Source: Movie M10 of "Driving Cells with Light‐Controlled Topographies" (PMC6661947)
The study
The authors print arrays of light-responsive azopolymer micropillars on glass-bottom dishes. Projected polarized laser light elongates each pillar along the local polarization direction. They use this to change the surface under living cells and test how the cells respond.

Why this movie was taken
It belongs to time-lapse recordings of MDA-MB-231 human breast cancer cells. Cells were seeded on undeformed pillars, left to adhere, the pillars were deformed by laser, and filming began about 24 h later. Green: fluorescent-protein-tagged nuclei (lentiviral; probably H2B-GFP). Red: pillars, most likely by autofluorescence as in the paper's fixed samples. Dots are undeformed pillars, short dashes elongated ones. Deformation profiles in this set were hyperbolic, azimuthal or linear; this one is probably hyperbolic, but the file is not labelled. Single panel, 240 frames, printed clock 0 to 54.97 h, so about 14 min per frame. Scale bar 50 µm.

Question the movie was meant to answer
How do the cells move over time on the deformed and undeformed areas, and does their movement bear any relation to local pillar direction?

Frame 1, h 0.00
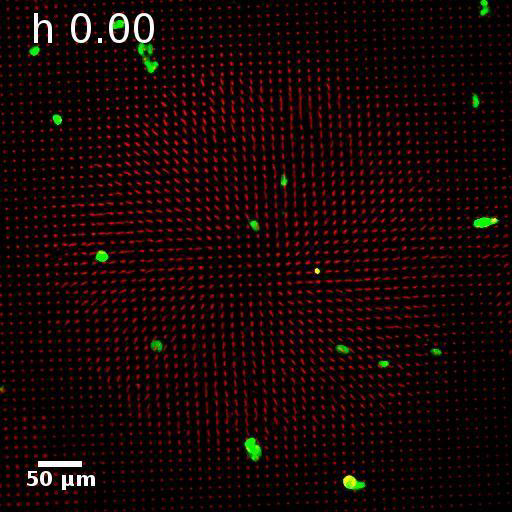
MDA-MB-231 cells are mesenchymal, E-cadherin-poor breast cancer cells that usually migrate singly. In such cells, actin polymerization pushes the front forward, integrin adhesions grip the substrate and actomyosin pulls the body and nucleus along. Elongated features can bias this cycle by stabilizing adhesions and protrusions along their axis (contact guidance). Here the pillars were reshaped beneath cells already attached, so the experiment tests whether local pillar direction steers migration.

At the start, the cells are sparse and mostly isolated, leaving room for individual movement. About seven nuclei lie on the elongated pillars, with others on the round pillars around them, an internal comparison. The pillars point roughly toward the patch centre, including along the diagonal in the close-up. That looks radial rather than hyperbolic, in which case following them would carry cells inward or outward. Pillars stand only about a nucleus-width apart, so a spread cell probably contacts several.

Several nuclei are oval, and a few near the centre and lower right seem tilted with nearby pillars, but too few to establish alignment. Very bright, lobed or clumped nuclei at the periphery may be clusters, rounded or dying cells. The label reports nuclei only, so protrusions and adhesions are unseen, and one frame cannot reveal movement.

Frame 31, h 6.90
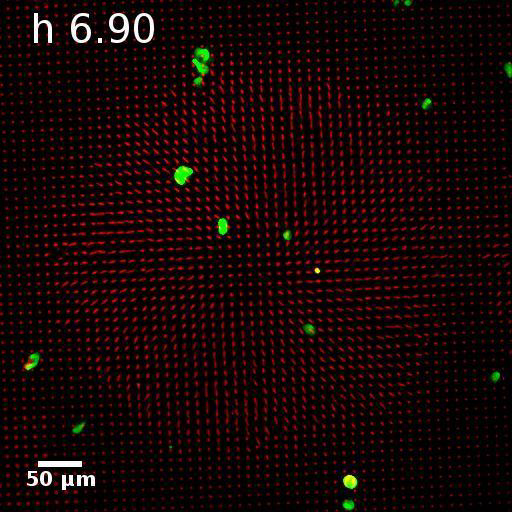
The cells crawl actively and singly on both surfaces, so elongated pillars are not needed for motility. On the patch, several travel roughly along the local pillars, in both directions. The bright nucleus on the left flank goes about 30 µm outward, then about 150 µm inward in some 3.5 h, before slowing near the centre and turning upright. Another bright nucleus enters from the round pillars and follows the upper-left diagonal inward. Above the centre, one cell runs about 130 µm outward and returns in nearly the same column.

This pattern suggests that pillars bias the axis of adhesion and protrusion without choosing front from rear; chance persistence remains possible with so few tracks. One lower-left cell leaves the patch, so there is no trapping.

The lobed group travels and rearranges while staying together, making death less likely than a cohesive cluster or multinucleate cell. The round, pillar-channel-bright body at the bottom stays put, probably a dead cell.

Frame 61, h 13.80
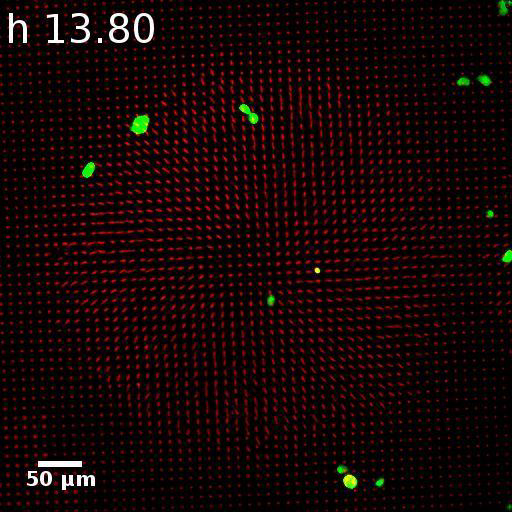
Two patch cells make long outward runs, and one then pauses and divides. The bright oval nucleus that had slowed near the centre travels about 130 µm out in roughly 3.5 h. On the way it meets the large lobed nucleus coming inward; their nuclei touch at h 8.7, and each continues past the other, so contact need not reverse a cell. The oval cell then hardly moves for about 2 to 3 h while its nucleus compacts. At h 13.11 two thin, parallel chromatin plates stand about 15 µm apart, as in anaphase, and swell into two touching nuclei. The separation runs roughly along the near-vertical pillars. The stop lasts far longer than mitosis, so the cell had probably begun weakening its adhesions beforehand.

The large lobed nucleus moves inward, then reverses and runs about 70 µm toward the upper-left rim in about half an hour. A dimmer cell crosses the centre from above and stalls just below it. These reversals again fit an axial bias without polarity. Guidance is not strict: a newcomer from the round pillars reaches the left rim, then moves about 80 µm across the local pillar direction. Perhaps weakly deformed rim pillars guide less.

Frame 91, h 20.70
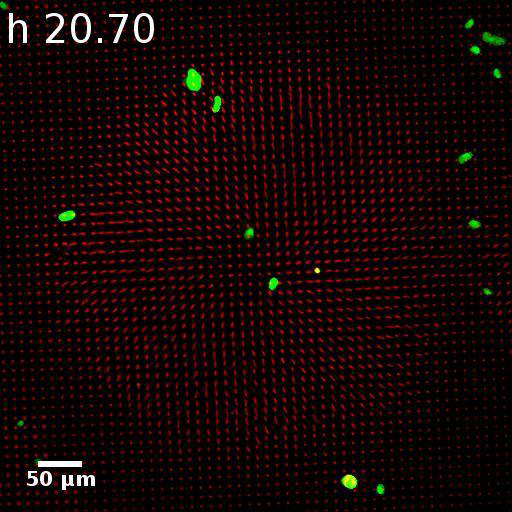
The two daughters separate and migrate independently, which supports mitosis. One first moves slightly outward, then lingers near the upper rim, its nucleus elongated along the local pillars. The other travels about 190 µm inward, passes the dimmer cell and crosses the centre. These opposite directions on similar pillars fit guidance along an axis without polarity, although post-mitotic separation could have set the initial directions.

The large lobed nucleus comes in along the diagonal, pauses for about 2 h while lengthening with the local pillars, then runs about 90 µm outward in just over an hour. Probably the cell repolarized and actomyosin tension stretched its nucleus along the new traction axis.

The left-rim cell that crossed the pillars now turns parallel to them. It apparently runs off the patch and returns, so guidance may engage after a delay. Cells on the round pillars also keep moving and several nuclei there are elongated, so nuclear elongation alone does not prove guidance.

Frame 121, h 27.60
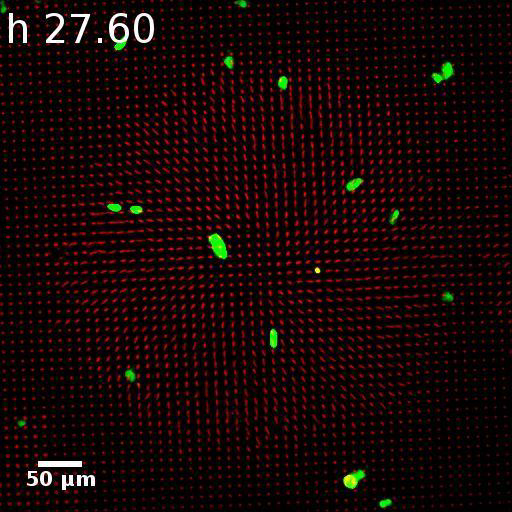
A second patch cell divides, and its daughters end up on the local pillar axis, though not at once. The left-rim nucleus rounds up and hardly moves from about h 22, then its chromatin condenses abruptly at h 24.4, marking mitosis. The daughter nuclei re-form pressed together, first on an oblique line, and swing parallel to the horizontal pillars over the next 2 h. Near h 27 they come apart and both run inward in single file, about 50 µm within an hour. The pause before condensation resembles the first division; in other cultured cells, adhesions already shrink in G2 [PMC6122981]. Here the pair travels the same way, so separation alone does not explain it.

The large lobed cell and the upper-rim daughter come to touch, at least by their nuclei, then part: the daughter leaves onto round pillars, while the large cell travels about 175 µm inward, its nucleus lengthening along the diagonal. Contact inhibition of locomotion could have triggered this repolarization.

The dimmer central cell runs outward along near-vertical pillars, opposite to the large cell, again supporting an axis without polarity. The other daughter creeps outward, its nucleus aligned. Another cell enters from the lower left along the diagonal, but one from the right first cuts across pillars, so guidance remains loose.

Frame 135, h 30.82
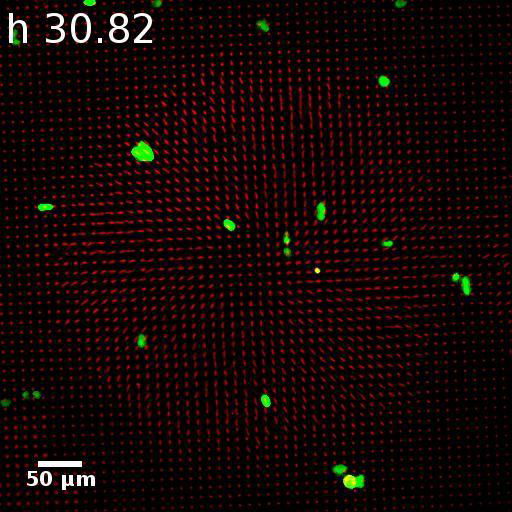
The cells keep reversing along the local pillar axis, and the large lobed cell now does so with no other nucleus near it. It halts near the centre, then runs back toward the upper left, about 100 µm within 40 minutes, before creeping on and broadening. Contact is therefore probably not required for repolarization, although protrusions are unseen.

The left-rim daughters part in opposite directions on the same pillars: one leaves outward onto round pillars, the other travels inward. The inward daughter's nucleus turns from horizontal to diagonal as the pillars under it change direction. An upper-right nucleus also swings toward vertical, suggesting that adhesions and traction are continually reset to the local pillars. Below the centre, the earlier daughter stays stretched and nearly still, then runs about 60 µm outward within half an hour.

A nucleus racing inward from the top becomes two aligned bodies that travel together. With no mitotic pause seen, a stretched lobed or binucleate cell seems likelier than division. One right-side cell still moves across pillars.

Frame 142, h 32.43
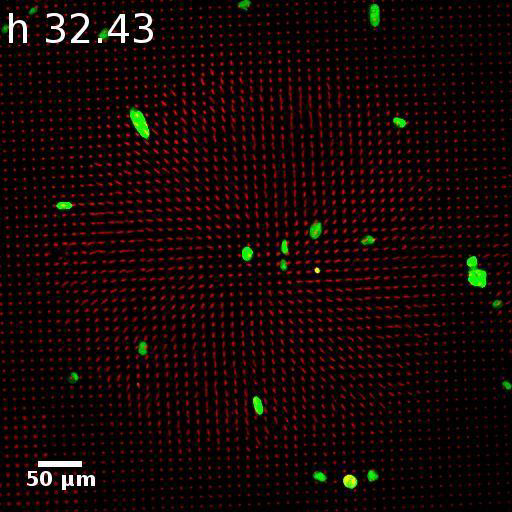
The patch cells keep moving along the local pillar axis, mostly inward this time, and two reversals again show that the axis does not fix front from rear. The left-rim daughter that had gone out onto round pillars stalls for almost an hour, then heads back in, gathering speed, with its nucleus still aligned. The large lobed cell creeps about 35 µm outward, then stops, and its nucleus changes from broad to long and narrow, nearly radial. As before its earlier run, it may be stretched between opposing adhesions before repolarizing.

The other left-rim daughter moves about 40 µm toward the centre, its nucleus rounding where pillars are short, perhaps because the cue weakens there. The paired bodies creep inward but their gap widens slightly, so two separate cells remain possible.

Outside the upper-right rim, where the pillars are nearly round, a cell travels about 50 µm at a wide angle to the radial direction, as expected where no directional cue remains. At the bottom, two nuclei move apart while the presumed dead body stays put.

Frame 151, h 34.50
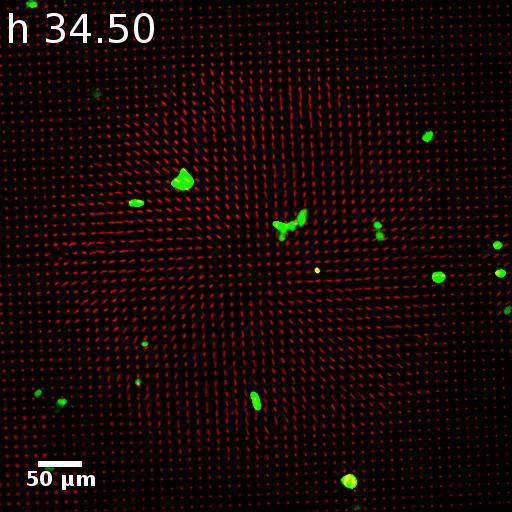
The large lobed cell repolarizes again, as its stretched nucleus had hinted. It creeps inward at first, then runs about 50 µm along the diagonal in under an hour before slowing, while its nucleus shortens into a broad, lobed mass. Tension between opposing adhesions has probably been released. The returning left-rim daughter also covers about 60 µm inward within an hour, then slows, its nucleus still parallel to the pillars.

Near the centre, the other left-rim daughter, the paired bodies and a neighbouring nucleus converge until they touch. Radial tracks may funnel cells together, although this daughter approaches obliquely and its nucleus lies across the local pillars. The pair rotates, separates and reverses outward, so two cells now seem likelier than one binucleate cell.

The right-rim cluster breaks up: a large nucleus leaves it and runs about 40 µm inward along near-horizontal pillars. At the lower left, a nucleus that has been creeping shrinks to a compact spot, fades from the focal plane, and is replaced by two bodies, each about half its former size and already about 45 µm apart. This is probably mitosis of a rounded cell, although fragmentation remains possible. The upper-right cell continues across nearly round pillars outside the rim.

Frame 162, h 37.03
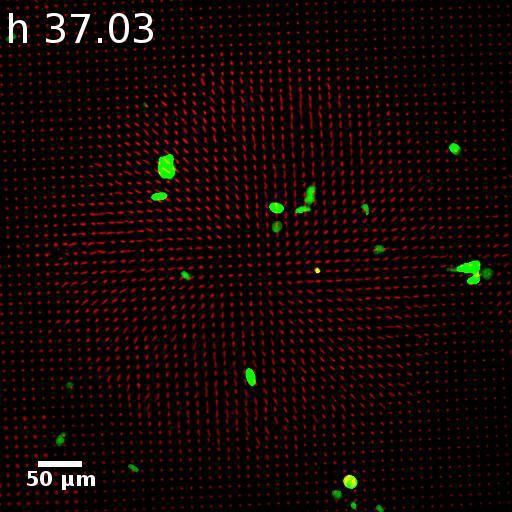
The patch cells keep switching front and rear along one axis, and a third cell now stretches before reversing. The large nucleus from the right-rim cluster draws out along near-horizontal pillars over about an hour, edging inward, then runs about 50 µm back outward in under an hour, trailing a thin nuclear tip, and meets its former neighbours. Tension between opposing adhesions, released at one end, probably drives this.

The lobed cell creeps about 35 µm inward while the left-rim daughter catches up until their nuclei almost touch. After a pause both turn outward, the lobed cell covering roughly 60 µm in an hour. Simple contact inhibition would favour separation, so it explains this shared direction poorly.

The two small lower-left bodies are motile cells, not fragments: one travels about 90 µm inward, the other a similar distance outward onto round pillars, favouring division. The central group lingers for nearly two hours before loosening. Right of centre, a touching pair drifts apart across the pillars, so guidance remains incomplete.

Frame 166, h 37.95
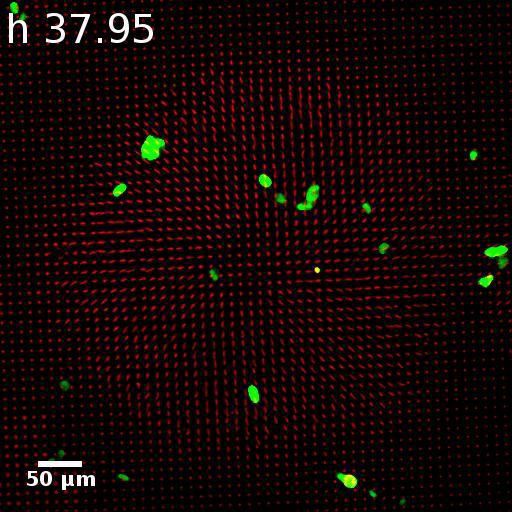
The patch cells mostly move outward, each along its own stretch of roughly radial pillars, so neighbours spread apart. The lobed cell creeps about 25 µm toward the rim while its left-rim companion barely moves for half an hour, then jumps about 30 µm outward within 14 minutes, widening their gap. The companion's nucleus then lies across the nearby pillars, so nuclear angle is an imperfect readout of travel, perhaps because traction also rotates the nucleus.

Above the centre, two neighbouring nuclei move about 35 µm outward together, leaving the touching pair almost still. The lower-left newcomer instead continues inward. At the right rim, the large nucleus moves out and loses its thin tip, consistent with release of tension at the rear.

At the upper left, one small, compact body splits into two adjacent spots, as in a dividing cell. A similar pair, farther apart, then lies over 100 µm away 14 minutes later and is gone in the next image. That is too fast for crawling; probably a rounded, loosely attached mitotic cell drifted in the medium, though detached fragments are possible.

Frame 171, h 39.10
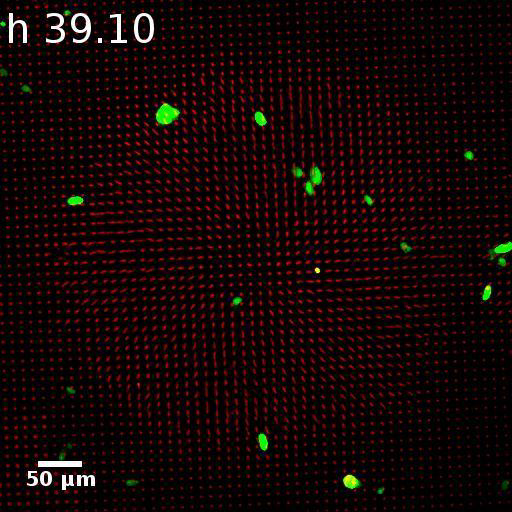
The cells keep spreading outward, and three follow their local pillars closely. One above the centre runs about 70 µm along near-vertical pillars at a steady pace. The bottom cell covers about 55 µm, slowing as it reaches the rim, where the directional cue probably weakens. The left-rim daughter moves about 50 µm outward while its nucleus swings from oblique to nearly parallel with the long horizontal pillars, so its earlier mismatch was temporary and traction has probably realigned it.

Other cells cut across the pillars. The lobed cell moves about 40 µm, first outward, then increasingly sideways across the diagonal, as its nucleus rounds up. The lower-left newcomer skirts the centre across short pillars, although its nucleus turns to match them; nuclear angle and travel thus separate again. Above the centre, the dimmer neighbour leaves its faster companion and moves obliquely to join the touching pair, which itself shifts outward. Brief contact may compete with pillar guidance, but chance encounter remains possible.

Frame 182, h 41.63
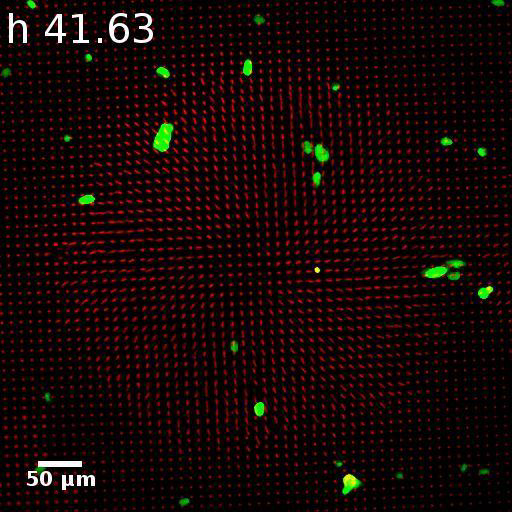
The patch cells again reverse along the pillar axis, and two show it clearly. The bottom cell creeps outward to the rim, then runs about 55 µm back inward, roughly half of it within 14 minutes. The large right-rim cell moves about 80 µm inward along near-horizontal pillars, its nucleus lying nearly parallel, and slows when it meets what seems to be a dim cell coming outward. Others persist: a dim nucleus right of centre travels about 130 µm to the upper rim, mostly along near-vertical pillars, and the lower-left newcomer turns outward along them, then stalls. The fast cell above the centre stops at the rim, consistent with a weakening cue there.

The lobed cell instead works across its diagonal pillars, its nucleus stretched the same way, edging outward before running about 40 µm back in half an hour. A newcomer was approaching from the round pillars, so contact inhibition is possible, but their nuclei stayed over 60 µm apart and protrusions are unseen. This large cell may span enough pillars to override their direction.

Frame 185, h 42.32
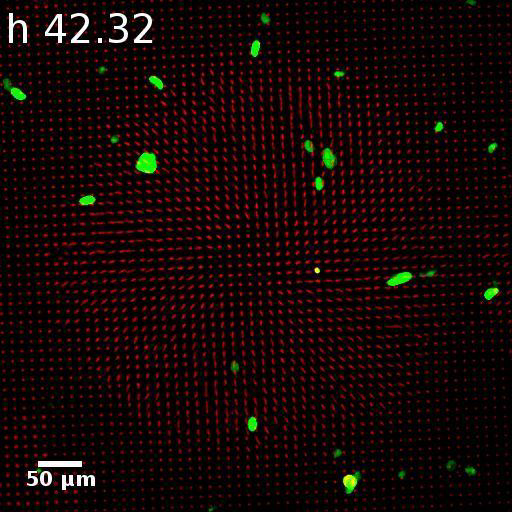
The patch cells keep moving along the local pillar axis, but meetings do not reliably turn them. The large right-rim cell resumes its inward run, about 40 µm along near-horizontal pillars, with an elongated dim nucleus following in single file, while the other dim neighbour apparently moves outward. Contact had slowed this cell without reversing it. The bottom cell reverses outward again, about 20 µm, and the dim cell above it moves a similar distance the same way.

The pause at the top rim was temporary: that cell speeds up outward onto round pillars, its nucleus still upright, perhaps through persistent polarity. The dim upper-right cell also leaves, but its nucleus turns crosswise, as expected if the cue ends there.

The lobed cell continues about 35 µm across its diagonal pillars, mostly early, then slows as its stretched nucleus becomes compact, probably as tension relaxes. A dim cell enters from the left toward it, so the slowing could reflect contact, though protrusions are unseen. The trio above the centre barely moves, merely loosening.

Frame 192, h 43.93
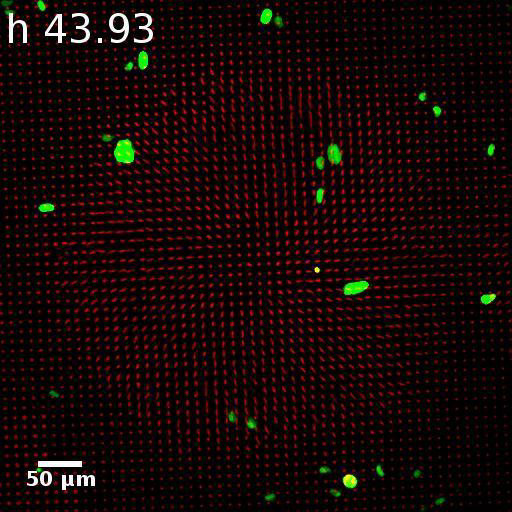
The patch cells still travel along the local pillars, and cells that leave the patch stay just as motile. The large right-rim cell runs about 50 µm inward, fairly steadily, with its nucleus nearly parallel to the horizontal pillars; its dim follower apparently reversed outward. The left-rim daughter edges inward, then turns and accelerates about 50 µm outward onto round pillars. The dim cell below the centre creeps, then runs roughly 40 µm outward to lie beside the bottom cell. The bottom nucleus shrinks to about half its size and by h 43.70 is a compact bar, which looks like chromosomes condensing for mitosis. The cell stands nearly still for only about an hour beforehand.

The dim upper-right cell, its nucleus already crosswise, covers about 100 µm sideways over round pillars. Elongated pillars thus seem to influence direction more than capacity to move.

The lobed cell stops crossing its pillars and moves about 30 µm outward, until its nucleus touches the dim newcomer's; it then slows without retreating. The top cell likewise stalls beside a neighbour, so contact may pause migration without reversing it.

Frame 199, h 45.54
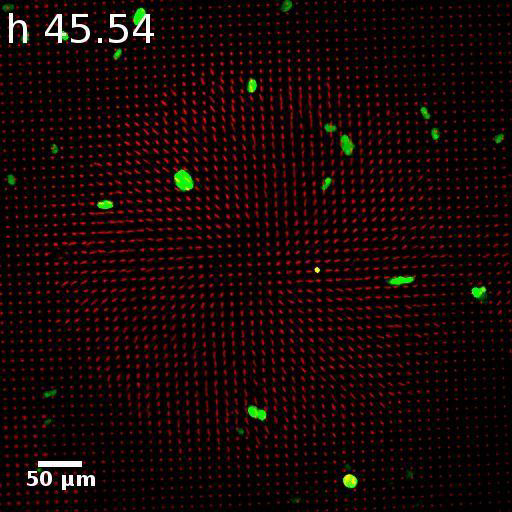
The patch cells resolve two contacts by separating in opposite directions, so my last reading, that contact pauses cells without reversing them, was premature. The lobed cell edges away from the dim newcomer while its nucleus lengthens. It then runs inward along the diagonal, about 55 µm within an hour, and its nucleus shortens again; the newcomer lingers, then goes outward over round pillars. At the top, the stalled cell waits about 40 minutes, then runs about 75 µm inward in a similar time as its neighbour leaves outward. This fits delayed contact inhibition of locomotion, probably with the pillars setting the escape axis.

Contact is not always evident. The left-rim daughter reverses on round pillars with no nucleus beside it and returns about 90 µm along near-horizontal pillars. The large right-side cell also turns, moving about 50 µm outward as its nucleus becomes thin and parallel to the pillars.

At the bottom, the cell divides. Its condensed chromatin splits near h 44.4 into two small, equal bodies, side by side across the near-vertical pillars, which dim and then swell into a touching pair while the dim neighbour stays separate. This cell is itself the inward daughter of the first division, so its cycle lasted about 31 h. Spindles therefore do not always lie along the pillars.

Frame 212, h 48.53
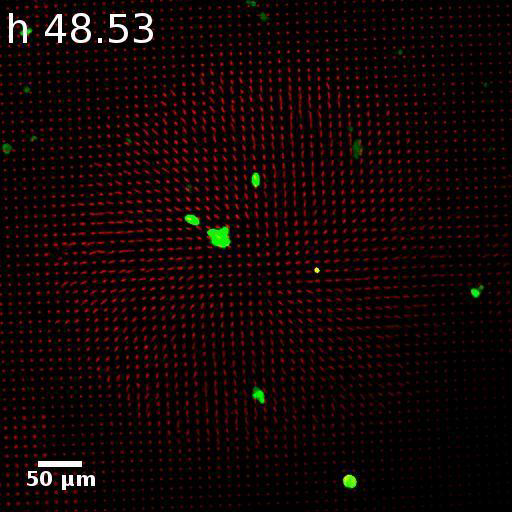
Three patch cells converge on the centre, each along its own local pillar axis, and the leader slows where the pillars are shortest. The top cell covers about 105 µm down near-vertical pillars, its nucleus upright. The left-rim daughter runs about 85 µm inward, then slows behind the large lobed cell, its nucleus swinging from horizontal to diagonal as the pillars beneath it turn.

The lobed cell moves about 70 µm inward over two hours, then barely advances, and its nucleus broadens and sprouts a distinct lobe. It stalls before the daughter's nucleus comes close, so loss of a directional cue at the centre is a better explanation than contact. With adhesions no longer lined up, tension probably relaxes and the nucleus becomes irregular.

At the right, the large cell runs about 95 µm outward beside its neighbour, then is lost from view. Peripheral nuclei and nearby pillars dim together, suggesting focus drift, so I would not infer death or departure. The newborn bottom pair stays together for hours as one lobed body, its sister nuclei overlapping, and only creeps inward.

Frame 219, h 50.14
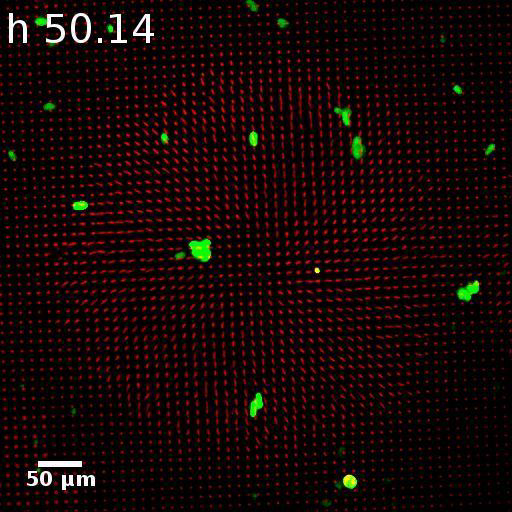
The three cells that converged on the centre do not gather there: two turn back outward along their own pillars. The left-rim daughter lingers behind the lobed cell for half an hour, then runs about 120 µm in roughly 40 minutes and stops at the left rim, its nucleus swinging from diagonal to horizontal as the pillars do. A dim cell was approaching from above, so delayed contact inhibition is possible. The top cell pauses, then accelerates about 45 µm outward with its nucleus still upright and no nucleus near it, so it probably repolarized spontaneously.

The lobed cell instead drifts about 25 µm around the centre, where short pillars give little direction. The dim cell seems to move inward to it, overlap its nucleus and emerge on its outer side, so contact need not repel.

At the bottom, the sister nuclei begin to part about 5 h after their birth, and now lie one behind the other along the near-vertical pillars, although their chromatin had separated across them. Peripheral nuclei and pillars brighten together, confirming focus drift, and a second right-rim nucleus is visible again. At the upper left, a nucleus still moves obliquely to its pillars.

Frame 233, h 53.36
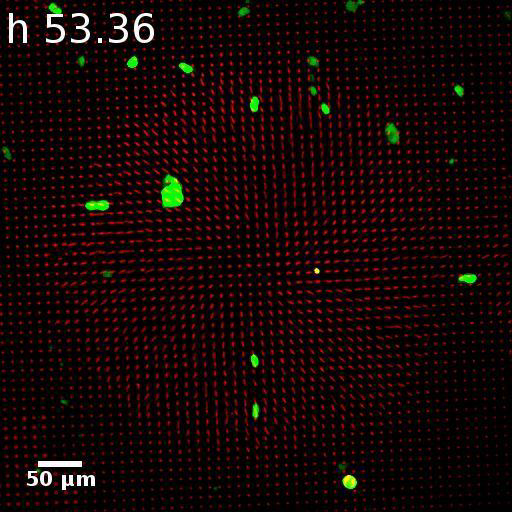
The left-rim daughter waits almost still for nearly 3 h, then its nucleus suddenly appears as two touching lobes lined up along the horizontal pillars, farther in than before. The nucleus never shrinks or condenses beforehand, unlike the dividing cells seen earlier, so division is unlikely. The cell has probably started a fast inward run and its nucleus is either stretched or caught at two positions.

Other cells keep shuttling. The top cell runs about 70 µm outward, pauses at the rim and returns about 30 µm, its nucleus always upright. The bottom sisters separate fully; one runs about 55 µm, further outward, and then back inward about as far, while both nuclei stay aligned with the pillars. The dim cell that passed the lobed one continues outward to the left.

The lobed cell moves outward, then slides about 40 µm as another dim nucleus arrives down the diagonal and apparently overlaps it. Contact may have blocked its path, and its dim new lobe may be that neighbour. An upper-right nucleus also crosses the pillars, so guidance stays incomplete.

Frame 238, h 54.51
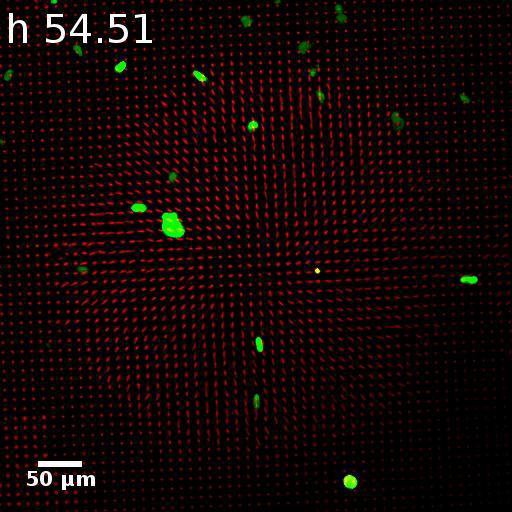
The left-rim daughter resumes its inward migration with a single nucleus. Within 14 minutes the two-lobed shape gives way to one compact nucleus about 35 µm farther in, with no second nucleus visible, and over the next hour it regains its former size. A fast forward jump with release at the rear fits well, whether the nucleus had been stretched or caught in motion. After a brief halt, its nucleus lengthens along the horizontal pillars and advances about 10 µm.

The lobed cell leaves the dim neighbour, confirming that its new lobe belonged to another cell. It moves about 35 µm obliquely across its pillars while the neighbour hardly advances, perhaps delayed contact inhibition.

Axial guidance persists elsewhere: the bottom pair creeps inward with nuclei aligned, and the dim left cell moves outward. The top cell travels about 25 µm inward, then stalls as its nucleus rounds and shrinks despite near-vertical pillars, probably through tension loss or early mitotic rounding.

